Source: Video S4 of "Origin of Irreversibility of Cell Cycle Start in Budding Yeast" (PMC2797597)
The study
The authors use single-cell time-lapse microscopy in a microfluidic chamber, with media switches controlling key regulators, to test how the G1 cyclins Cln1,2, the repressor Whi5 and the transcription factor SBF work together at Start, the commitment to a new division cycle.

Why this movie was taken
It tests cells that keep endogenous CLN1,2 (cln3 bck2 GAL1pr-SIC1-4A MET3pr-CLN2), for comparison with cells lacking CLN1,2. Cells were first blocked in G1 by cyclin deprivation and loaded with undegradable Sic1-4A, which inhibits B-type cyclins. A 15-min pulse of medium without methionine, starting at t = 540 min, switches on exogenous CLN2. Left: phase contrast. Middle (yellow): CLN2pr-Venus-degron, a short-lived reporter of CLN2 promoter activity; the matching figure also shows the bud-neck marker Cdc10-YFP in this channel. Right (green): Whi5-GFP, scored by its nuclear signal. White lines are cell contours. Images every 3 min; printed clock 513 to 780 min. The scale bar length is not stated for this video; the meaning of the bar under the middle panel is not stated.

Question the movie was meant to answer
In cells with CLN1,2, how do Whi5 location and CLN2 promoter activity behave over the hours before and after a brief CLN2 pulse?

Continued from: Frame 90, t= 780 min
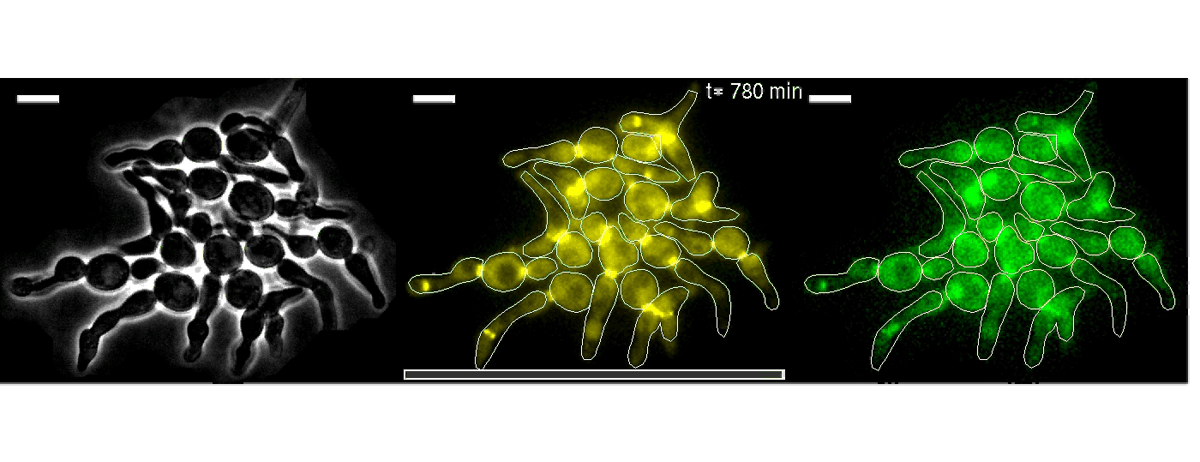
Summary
These cells lack Cln3 and Bck2, the usual starters of Start, so Whi5 holds SBF repressed although the CLN1,2 feedback loop is intact. At 513 min Whi5 was nuclear in most of the eleven cells and CLN2 promoter activity was near silent. One cell escaped early: its Whi5 was even by 522 min, with a Cdc10 neck by 528 and a bud by 540. After the pulse began at 540 min, Whi5 left the other nuclei, mostly between 546 and 558. Cdc10 then marked bud sites by about 570 min, and all eleven cells had budded by 594. Venus rose slowly, to about twice its pre-pulse level by 630 min and three times by 666, then levelled off. Whi5 stayed out for about three hours; from about 750 min one mother, and from about 768 a second, probably regained a nuclear patch. Buds grew into long projections and new growth sites kept appearing, beside old necks and away from them, without evident division. This fits Cln-Cdk1 driving polarity while Sic1-4A blocks Clb-Cdk1, which would otherwise switch growth away from the tip and help turn SBF off.

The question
In cells with CLN1,2, a brief CLN2 pulse is followed by lasting Whi5 exclusion and sustained CLN2 promoter activity in most cells. Frames at 513 and 558 min show the switch from nuclear to even Whi5; 666 and 723 min show Whi5 still excluded and Venus raised; at 780, 225 min after methionine returned, nine of eleven mothers show no convincing patch. In the companion movie of cells lacking CLN1,2, Whi5 patches return in many mothers by about 606 min, roughly 50 min after the pulse, and Venus falls to less than half its peak by about 700. That contrast supports CLN1,2 as the cause of the persistence, though BCK2 is not listed as deleted in that strain. The movie answers only partly for the time before the pulse, because it shows just 27 min of the arrest and one cell fired early. Cdc10-YFP bleed-through is a minor complication.

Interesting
1. One cell committed before the pulse. Basal CLN1,2 or leaky MET3pr-CLN2 may have crossed the loop's threshold by chance. The early budding is certain, the cause a guess. Many arrested cells could be followed without a pulse, with and without MET3pr-CLN2 or CLN1,2.

2. Cells rebudded repeatedly, on mothers and on bud tips, while old necks largely kept Cdc10 and Whi5 mostly stayed out. Polarity may be re-triggered without resetting Start, by an independent oscillator or by local competition for Cdc42 and septins. In the companion movie, which also has Sic1-4A, the first buds stay short and rounded, so long projections probably need persistent Cln-Cdk1 as well as low Clb-Cdk1. I'm confident of the rebudding, not its timing mechanism. Imaging active Cdc42, with Cln-Cdk1 inhibited at set times, would help separate them.

3. Two mothers probably took Whi5 back late, and in one of them Venus also fell. The loop may weaken as cells enlarge, or a phosphatase may win locally. I'm fairly sure of the patches, not the cause. Longer filming with a separate nuclear marker would show whether more cells follow.

4. Whi5 left within about 18 min, but Venus climbed for over an hour. Slow reporter maturation is unlikely to explain this, because Venus in the cells lacking CLN1,2 nears its peak by about 600 min; nor does that fit CLN1,2 feedback being needed for the rise. Loss of Bck2 may slow SBF output. I'm sure of the delay, not its source. Counting CLN2 transcripts with and without BCK2 would test it.

